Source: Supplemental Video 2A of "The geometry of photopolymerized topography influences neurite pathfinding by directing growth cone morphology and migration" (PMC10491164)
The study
The authors use photopolymerization to make methacrylate surfaces with shallow, slope-edged zigzag channels (20 µm wide, several turn angles and depths), and test how regenerating mouse sensory neurites grow on these surfaces.

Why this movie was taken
To follow living neurites over time on the angled channels, as fixed samples show only one moment. The cells are replated dorsal root ganglion neurons from neonatal (p3-5) Pirt-GCaMP3 mice, cultured about 18 h on the laminin-coated pattern. The grey signal is GCaMP3, a genetically encoded calcium indicator, which also makes the neurons visible. Primary cultures also contain non-neuronal cells. Single panel. Part A is an 8 µm deep, 60° channel; part B is 4 µm deep, 60°; which part this file is was inferred from file order. The printed clock runs from 00:00:00 to 01:08:20, about 20 s per frame over 206 frames (the methods say 15 s). Scale bar 20 µm.

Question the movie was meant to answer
How do the growth cones and neurite shafts behave over time on the angled channels?

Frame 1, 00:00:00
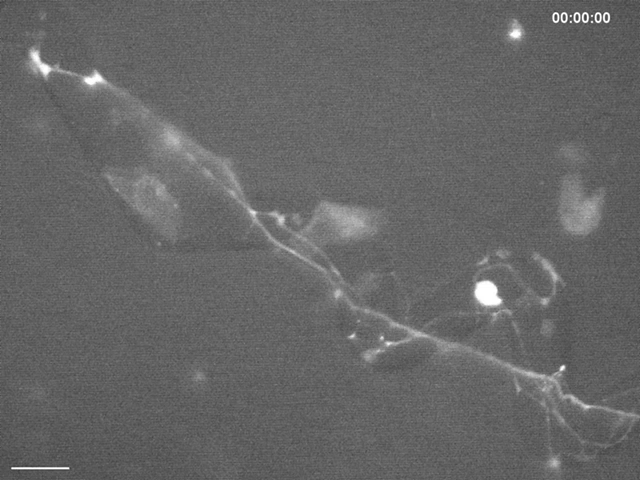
These are sensory neurons regrowing axons after replating, which cuts off their old processes. Each neurite is led by a growth cone, whose actin-rich filopodia and lamellipodia probe the surface and grip laminin through integrins. Microtubules behind it consolidate the advance into a shaft, which is under tension and tends to straighten unless adhesions hold it. A channel with a 60° turn sets these behaviours against each other: the growth cone must steer along the sloped edge or climb out, and the shaft must keep the bend or cut the corner.

After about 18 h, growth is well advanced. Several neurites run together as a long bundle that splits and rejoins, probably by adhering to one another, while finer branches leave it, some ending in small swollen or curled tips. The brightest swellings, at the bundle's far end, are probably growth cones or varicosities; one frame cannot separate high calcium from simply thicker cytoplasm holding more GCaMP3. The dim, flat cells beside the bundle, one with a visible nuclear region, are probably glia or fibroblasts, and could offer another adhesive substrate. The small, intensely bright round body may be a rounded or dying cell. The channel walls are barely visible, so how the bundle sits relative to the turn remains uncertain.

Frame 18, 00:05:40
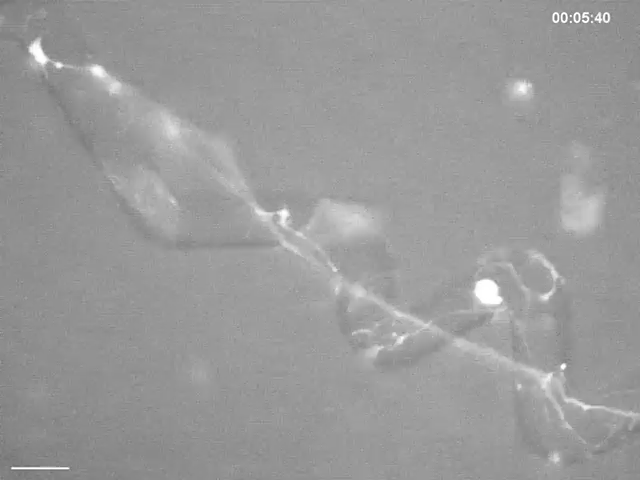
The bundle straightens sideways without extending over these minutes. Mid-bundle, the shaft slides about 3 µm away from a channel bend where it had made a kink, fastest in the first two minutes, and ends as a nearly straight line across the corner that the wall turns around. The channel walls now show as dark edges, resolving the earlier uncertainty. The leading neurite also swings 2 to 3 µm outward while the tip stays in place. This fits a tensioned shaft shortening its path as an adhesion weakens, although most of the corner-cutting happened before filming.

Several side branches instead lie within the outlined bends, and some look sharper as the main shaft blurs. The two are therefore probably at different heights, which would also explain part of the change in the looped branch. A bright tuft on one collateral also creeps about 4 µm toward the shaft.

Near the far end, the second swelling stretches along the neurite and separates into two beads, and a small bead appears on the thin link to the outermost swelling. Cytoplasm or organelles are probably shifting along the shaft. The whole field brightens, background included, so this is not evidence of rising calcium.

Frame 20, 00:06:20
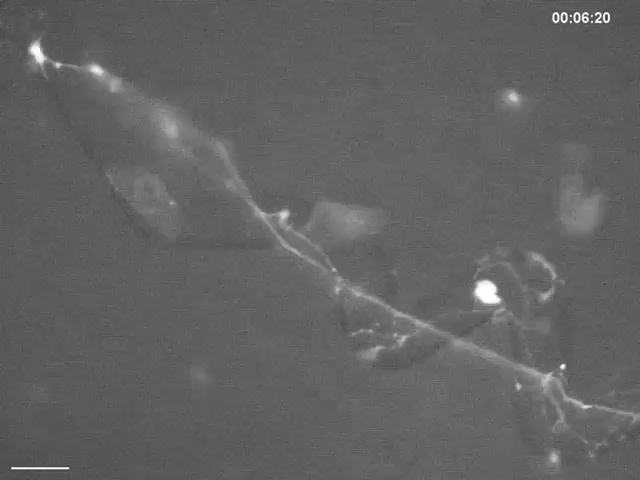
The main bundle stays close to its anchor points: its forks and contact points hold their positions to within about a micrometre, so over these 40 seconds the action is confined to fine branches. Near the far fork beside the last bend, a branch that had run continuously toward the channel edge now ends in a small loop partway along, with beaded fragments beyond it. A growth cone that loses its grip on laminin can be reeled in by actomyosin tension, and a slack neurite often curls, so partial retraction is possible. However, the fragments still lie along the branch's former course and the focal plane shifted, so a buckled branch dipping out of view fits at least as well.

The bundle's parallel strands are now better resolved, confirming that it is several neurites rather than one thick shaft. A short, thin process beneath the outermost swelling also stands out, consistent with a growth cone probing with filopodia. The field-wide dimming includes the background, so it does not report a fall in calcium.

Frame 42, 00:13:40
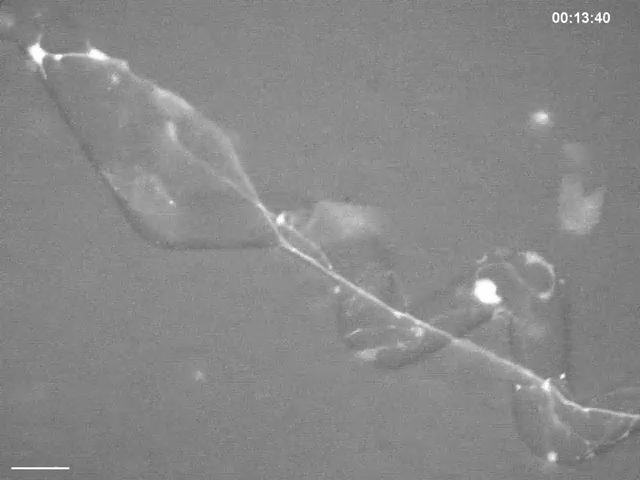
The bundle is coming apart into separate neurites at its far end, and the outer one bows away from the channel instead of straightening. Where it had run against an inner neurite, it jumps roughly 4 to 5 µm outward within about 20 seconds at 00:06:40, then drifts further. Near its first large swelling it shifts about 5 µm over the seven minutes, so its link to the outermost growth cone-like swelling goes from slanted to straight. The smaller bead beside it stays behind and fades. The inner neurite, ending in a blunt swelling that may be a growth cone, remains in place and is now distinct. So abrupt a parting suggests that adhesion between the two neurites failed; what pulls the outer one sideways is not visible, though lateral filopodia could.

Mid-bundle, the shaft shifts another micrometre or so and has lifted off a contact point near a channel bend, leaving a bright bead beside a straighter line. Adhesions here are therefore less permanent than I said: when one fails, the tensioned shaft probably shortens its path across the bend. Below it, the tuft on the collateral slides a further 6 µm toward the shaft.

Near the other fork, the small loop is gone but a faint branch can still be traced toward the wall, so the retraction I suggested looks less likely than a change of focus.

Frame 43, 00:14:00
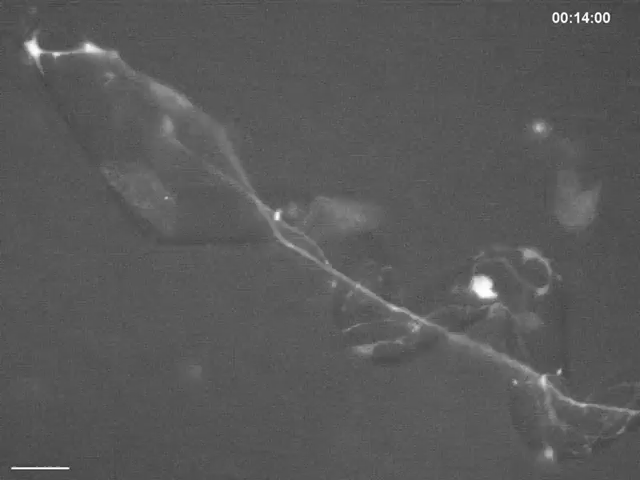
The neurites hold their positions over these 20 seconds, with no measurable growth cone advance or shaft movement. The outermost swelling, the forks, the round bright body and the beads all shift together by about 2 µm, so this is drift of the field. The bead mid-bundle stays off the straightened shaft with the gap unchanged, so the detachment described at 00:13:40 has persisted without visible re-adhesion.

Refocusing brings out fine neurites within the channel bends, including a thin one running from the main shaft toward the round body and short side processes beneath the shaft. Growth into the channel therefore coexists with the shaft that cuts across it. The branch at the far fork is also clear again for part of its length, so focus probably explained much of its fading; my retraction reading is weaker.

The out-of-focus bright speck beyond the channel moves against the field's drift by several micrometres, so it is probably loosely attached or floating. The dimming includes the background and says nothing about calcium.

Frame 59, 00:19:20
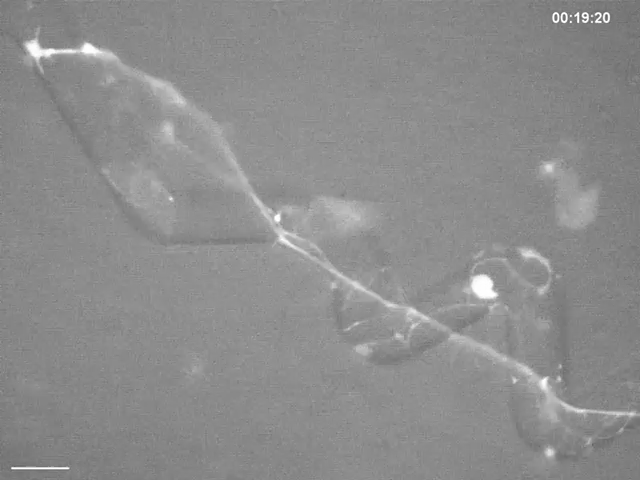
The neurite beyond the last fork sags about 2 µm deeper into its bend while a side branch extends beneath the mid-bundle shaft. The sag comes mostly between about 00:17:20 and 00:18:40. Over the same minutes the loose side strand near the contact bead closes by nearly 2 µm toward the main shaft, more than 100 µm away. A shared fall in bundle tension could do both, since in olfactory axons lower tension lets neighbouring shafts zipper together [PMC5478281], although two separate local adhesion changes could look the same.

The compact bright tuft under the shaft, just before the round body, opens into a forked process reaching roughly 6 µm toward the lower wall. It lengthens mainly after about 00:17, which suggests local actin protrusion, with microtubules perhaps following. Focus also moves toward the walls, so some of that length may have been hidden before. A finer finger on the opposite side appears briefly and fades, as a failed probe might. The outermost swelling shows clearer spikes without advancing, favouring a stalled but still adherent growth cone.

The distant speck travels about 14 µm, mostly by 00:15:40, then stops by a flat cell, fitting loose material that settled. The brightening includes the background, so it does not report calcium.

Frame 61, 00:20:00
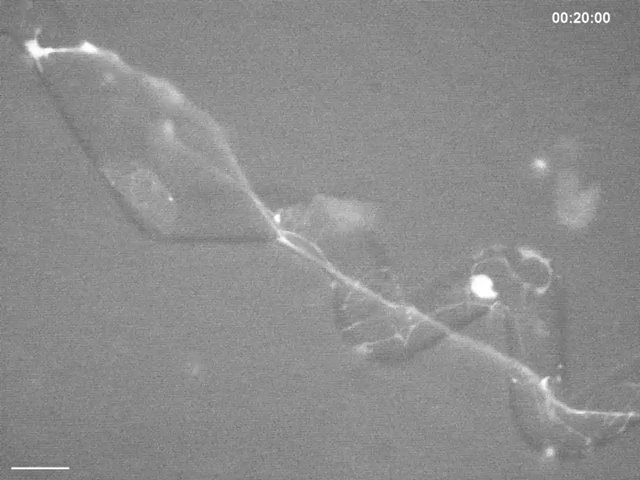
The neurites neither advance nor retract measurably over these 40 seconds; the shaft, its anchor points and the outermost growth cone-like swelling hold their places. Focus moves deeper into the channel, blurring the main shaft while sharpening the collaterals and the granular interior of the flat cell, which supports the shaft spanning the bend above the branches.

The forked collateral's lower tip stays put, but one arm now appears continuous with a thin strand reaching the blunt swelling near the lower wall. That swelling may be the collateral's growth cone, with the fork a branch point or contact behind it. Some of the growth I described at 00:19:20 was therefore probably focus revealing an existing branch. A fine neurite also becomes visible running from beneath the round body down inside the next channel arm, so thin branches can follow the channel's turn.

The distant speck moves another 3 µm or so, so it had not settled as I thought. Dimming includes the background and does not report calcium.

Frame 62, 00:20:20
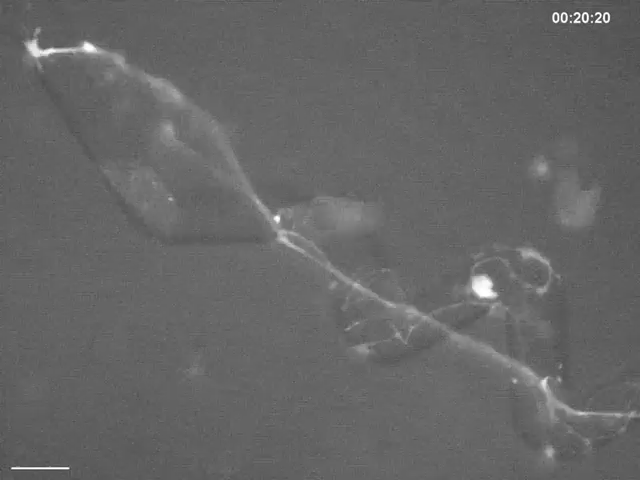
The neurites essentially hold still over these 20 seconds: the shaft, its forks, the contact bead and the outermost growth cone-like swelling keep their positions, as expected if adhesions balance the tension along the bundle. Growth at rates typical of sensory axons elsewhere, tens of micrometres per hour, would add well under a micrometre in this time, so a pause cannot be told from slow advance.

The forked collateral keeps its V shape, and the strand from it to the blunt swelling near the lower wall persists, supporting a real connection inside the channel. A short spike now stands out from the fork's junction. It could be a filopodium, but a fainter trace was already there and focus has changed slightly. The flat cell beside the bead shows a different outline, which defocus could also explain, so I would not call it spreading. The dimming includes the background and does not report calcium.

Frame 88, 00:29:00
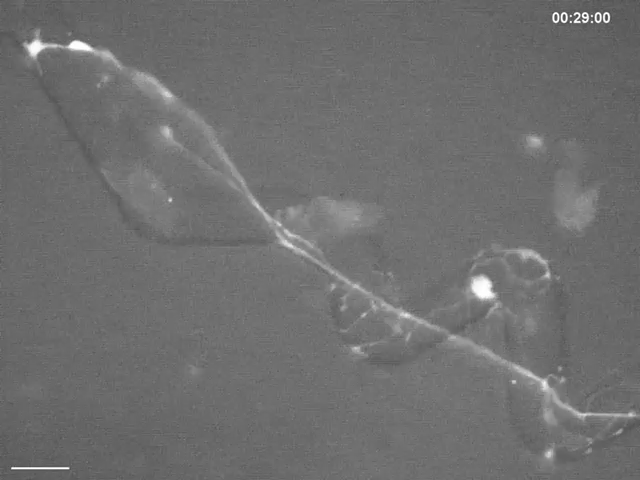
Cytoplasm is probably moving toward the tip of a leading neurite that is not advancing. The second swelling slides about 3 µm toward the outermost growth cone-like swelling over nearly nine minutes, and broadens while the outermost one stays in place. That fits slow bulk movement of cytoplasm or clustered organelles better than fast transport of single vesicles, though a travelling membrane swelling is also possible. Behind it, the outward bow of the outer neurite starts to relax, coming back about 2 µm.

Inside the channel, the collaterals remodel beneath a shaft that shifts by less than 2 µm. The V-shaped fork collapses early into a compact tuft, consistent with at least one exploratory arm withdrawing. A neighbouring short strand gradually becomes traceable up to the shaft, either by extending or by rising into focus. The tip near the lower wall persists, so a foothold there outlasts the fork.

The bead beside the flat cell is drawn 1 to 2 µm toward the bundle and dims after about 00:23, leaving only a small remnant where it meets the side strand. It was therefore probably reabsorbed or pulled in, and not simply lost. The strand toward the round body also fades, but the focus shift toward the shaft could explain that.

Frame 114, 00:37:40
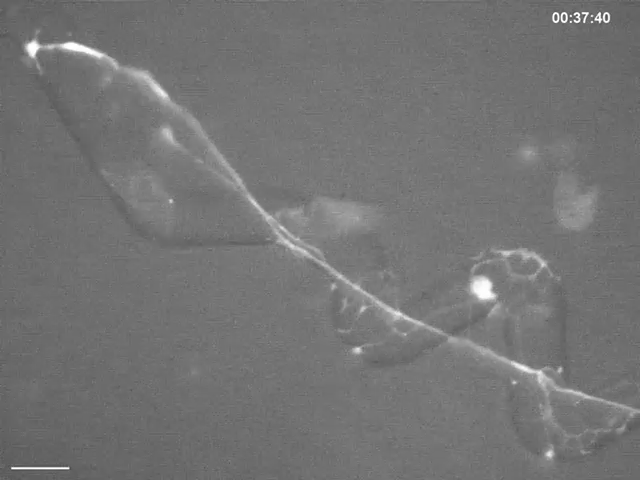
The shaft straightens again, this time beyond the last fork, where a kinked neurite pulls free and cuts across the channel bend. The kink begins to ease from about 00:29, with the corner still sharp at 00:30:20, moves fastest after 00:33 and is nearly gone by 00:37:40, having shifted between 6 and 7 µm while the fork itself moves about 4 µm the same way. This probably reflects a failing adhesion, with tension shortening the path; the smooth loss over minutes suggests gradual peeling rather than a single snap. The bow of the outer neurite also relaxes by 1 to 2 µm.

Fine branches below do not follow. The one descending from the fork keeps its tip near the wall, and a thin network still curves around the bend. Its greater clarity is partly focus, but it supports anchored branches coexisting with a shaft that shortcuts the turn.

The second swelling lengthens back along its neurite, thinning as it does, while the outermost growth cone-like swelling stays put. I earlier inferred flow toward the tip; redistribution in both directions now seems likelier. The collaterals' foothold near the lower wall persists.

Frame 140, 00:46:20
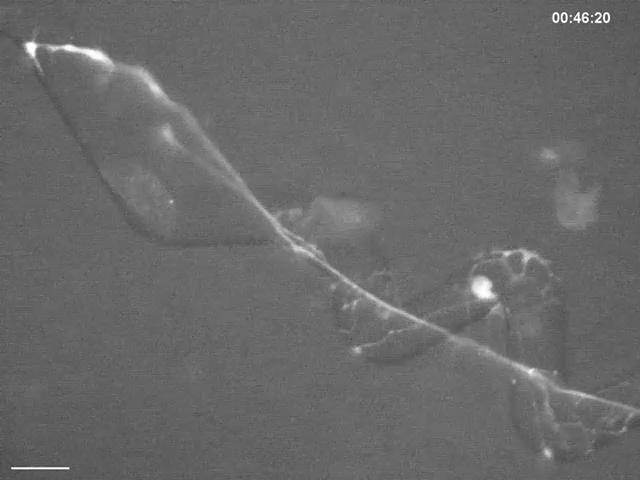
The fine neurites inside the channel are rearranging, and the last fork slides about 3 µm along the shaft toward the outermost swelling. There the descending branch and the shaft now part earlier, as in unzippering, which raised tension favours in olfactory axons [PMC5478281].

The meshwork lining the bend above the round body loses its wide polygon: from about 00:40 the gap shrinks step by step, and its lower strands draw together into a narrow V. One corner slides about 5 µm along the rim in six to seven minutes, close to the 1 µm per minute reported for zippering axons [PMC5478281]. Touching neurites may therefore be adhering along their length, although retraction of one strand could look similar.

Below the shaft, the strand from the persistent foothold straightens from a bent path into a taut, beaded line by about 00:42, then stays. It now seems to continue faintly beneath the shaft toward the round body. It may therefore be a neurite following the channel arm, and not a shaft collateral as I proposed; focus probably contributes to this view.

At the far end, the second swelling's bright bulk moves roughly 7 µm away from the still stationary outermost growth cone-like swelling, mostly after 00:43. This supports two-way redistribution of cytoplasm rather than delivery to the tip.

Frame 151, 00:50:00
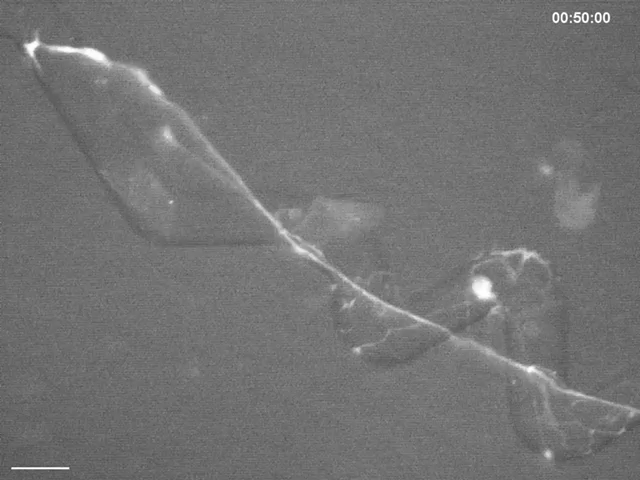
The neurites mostly hold their arrangement over these four minutes, with shaft, forks and outermost growth cone-like swelling neither advancing nor slipping, so tension and adhesion appear near balance.

In the bend above the round body, the narrow V persists through the interval instead of closing further. Zippering stalls where the pull of the strands matches their mutual adhesion, so this fits a paused junction, although a halted retraction would look the same. The V's late fading is probably focus.

The strand from the foothold near the lower wall keeps its tip but shows a small kink from about 00:47. It is therefore less taut than I described; probably it is held at an intermediate adhesion, or has slackened slightly.

Along the leading neurite, the elongated swelling behind the second one appears as two beads by 00:50:00. Cytoplasm or organelles may be clustering there, but the neurite also came into sharper focus.

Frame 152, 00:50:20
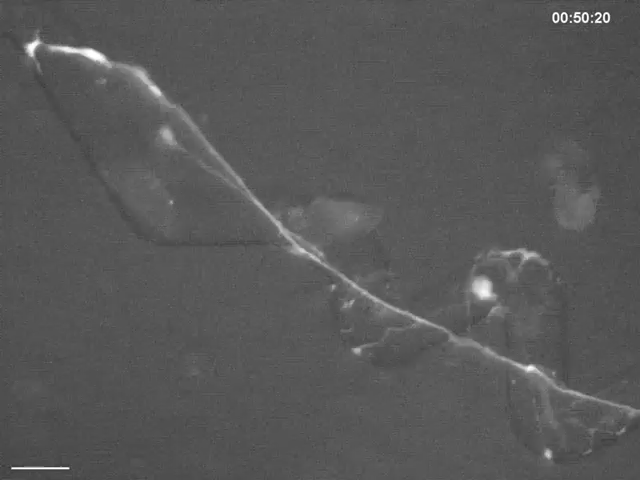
The neurites hold still over these 20 seconds. The shaft, its forks, the foothold near the lower wall and the outermost growth cone-like swelling all keep their positions, so neither advance nor slippage can be measured over so short a time.

Focus now favours the shaft, and the inner neurite can be followed from its blunt swelling back to where it joins the bundle. This supports the reading of a separate neurite that adheres to its neighbours behind that junction and diverges ahead of it. The kink in the foothold strand persists, as expected if an intermediate adhesion holds it. The V above the round body is still present but softer, with no clear sign of further zippering.

The two beads behind the second swelling merge again into one elongated brightness, so focus probably explained much of the beading I noted at 00:50:00. The speck beside the distant flat cell disappears, consistent with loose material leaving the focal plane. The dimming includes the background and does not report calcium.

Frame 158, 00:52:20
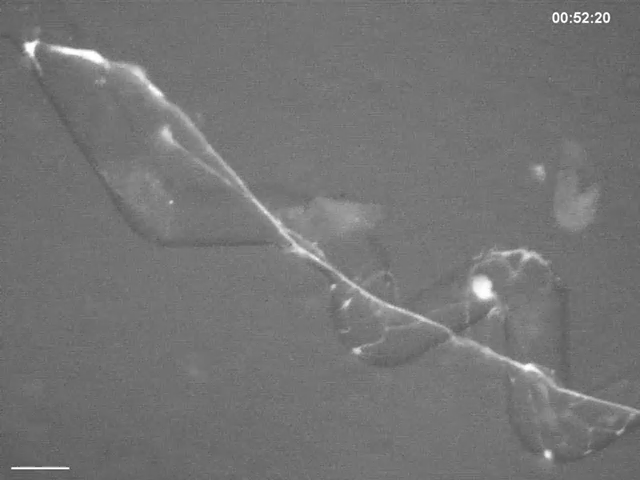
The neurites keep their anchor points, but a side pull seems to be bending the strand from the foothold near the lower wall. Its tip stays fixed while the gentle kink sharpens over these two minutes into a step: the strand leaves the foothold, rises steeply, then turns toward the shaft. A faint line continues from that corner under the shaft toward a thin loop on its other side, so the corner may be a three-way junction, with a crossing neurite pulling it sideways. That would explain the kink better than the slackening I suggested at 00:50:00. Focus moves into the channel at the same time, so part of the change may be revealed rather than new.

The shaft, its forks and the outermost growth cone-like swelling stay put. The V above the round body keeps its arms while its lower point fades, which gives no clear evidence of zippering. The speck by the distant flat cell returns, so it had only left focus. The brightening includes the background and does not report calcium.

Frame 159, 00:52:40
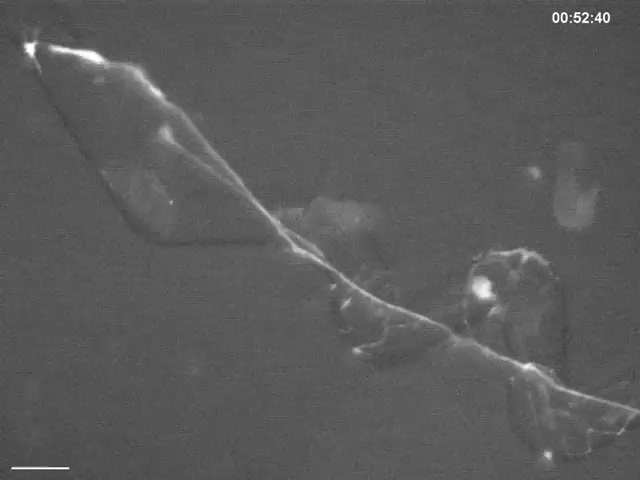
The neurites keep their anchor points over these 20 seconds: the shaft, its forks, the inner neurite's blunt swelling and the foothold near the lower wall neither advance nor slip.

The strand from the foothold keeps its stepped bend, so the side pull or adhesion holding that corner persists. Its run toward the shaft fades to a short stub, and the thin loop across the shaft nearly disappears. Focus has moved toward the shaft, so these parts probably lie deeper in the channel and have not retracted. The three-way junction I proposed therefore stays unconfirmed.

The outermost growth cone-like swelling shows fine spikes pointing away from the channel, which fits filopodia still probing from a stalled tip, though sharper focus may simply reveal them. Its link to the second swelling looks thinner and fainter, but with both ends in place this does not show a break. The dimming includes the background and does not report calcium.

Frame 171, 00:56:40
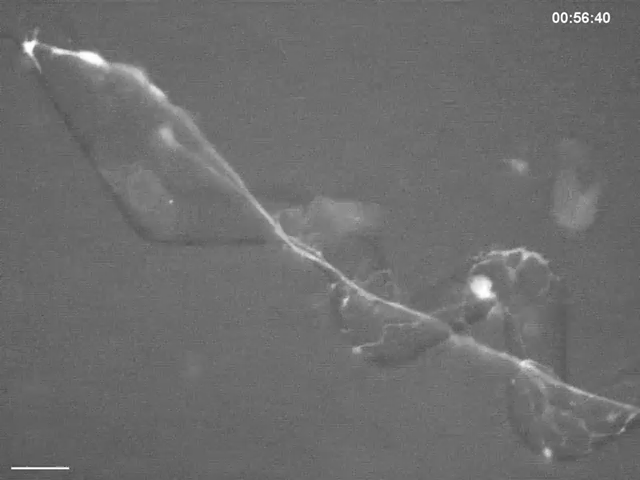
The neurites inside the channel keep their routes while the shaft above them creeps sideways: it moves less than a micrometre mid-bundle, and the last fork slides nearly 2 µm toward the outermost swelling. The foothold strand still has its stepped bend, and its run toward the shaft is traceable again from about 00:53. It fits a faint line that emerges on the shaft's other side and reaches the round body. This strengthens the idea of a neurite passing beneath the shaft along the channel arm. The thin loop also returns but shows no clear connection to the corner, so the three-way junction I proposed looks less likely; a local adhesion could hold the bend instead. Focus moving into the channel explains the recovery, so none of this is new growth.

The V above the round body regains its lower point, so its earlier fading was not zippering.

The link to the outermost growth cone-like swelling is continuous again, which argues against a break. The second swelling becomes shorter and rounder, probably as cytoplasm gathers there, though the tip does not advance. The distant speck drifts about 6 µm, so it remains loose.

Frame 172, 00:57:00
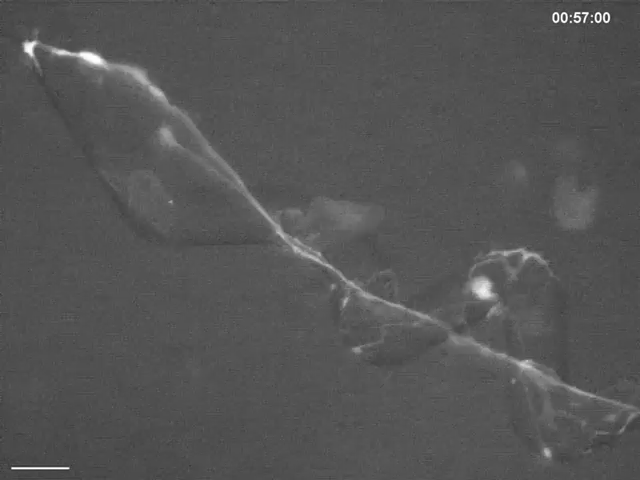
The neurites hold their arrangement over these 20 seconds. The shaft, its forks, the inner neurite's blunt swelling, the foothold near the lower wall and the outermost growth cone-like swelling all keep their positions, so adhesion and tension still appear balanced and no advance can be measured.

Inside the channel, the foothold strand keeps its stepped bend, but its run toward the shaft fades, as does the faint line emerging on the other side toward the round body. Both dim together as focus shifts, which fits a single neurite passing beneath the shaft at one depth, though it does not prove continuity. The thin loop beside the shaft stays visible while that line fades, so the loop probably lies at a different height, further weakening the three-way junction I proposed.

The V above the round body keeps both arms and its lower point, with no sign of zippering. The dimming includes the background and does not report calcium.

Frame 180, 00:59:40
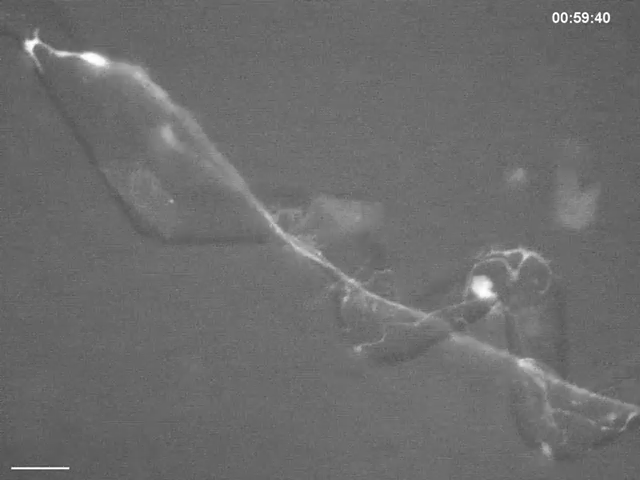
One fine neurite probably follows the channel arm beneath the main shaft, and this is now the clearest evidence for it. From the foothold near the lower wall, the strand makes its stepped bend, runs toward the shaft, crosses it obliquely and reaches the round body as a nearly continuous line. It becomes clear whenever focus moves into the channel, so it was revealed, not newly grown. The collateral reading I gave early on now looks unlikely, though whether the neurite ends at the round body or passes it remains unclear.

The shaft blurs along much of its distal length, while the outermost growth cone-like swelling stays sharp, with forked spikes and a short process along the channel wall. The tip therefore probably grips the wall or its edge while the shaft behind spans above. It does not advance measurably, and the second swelling also holds its place.

The V above the round body keeps its junction, with no sign of zippering. The brightening includes the background and does not report calcium.

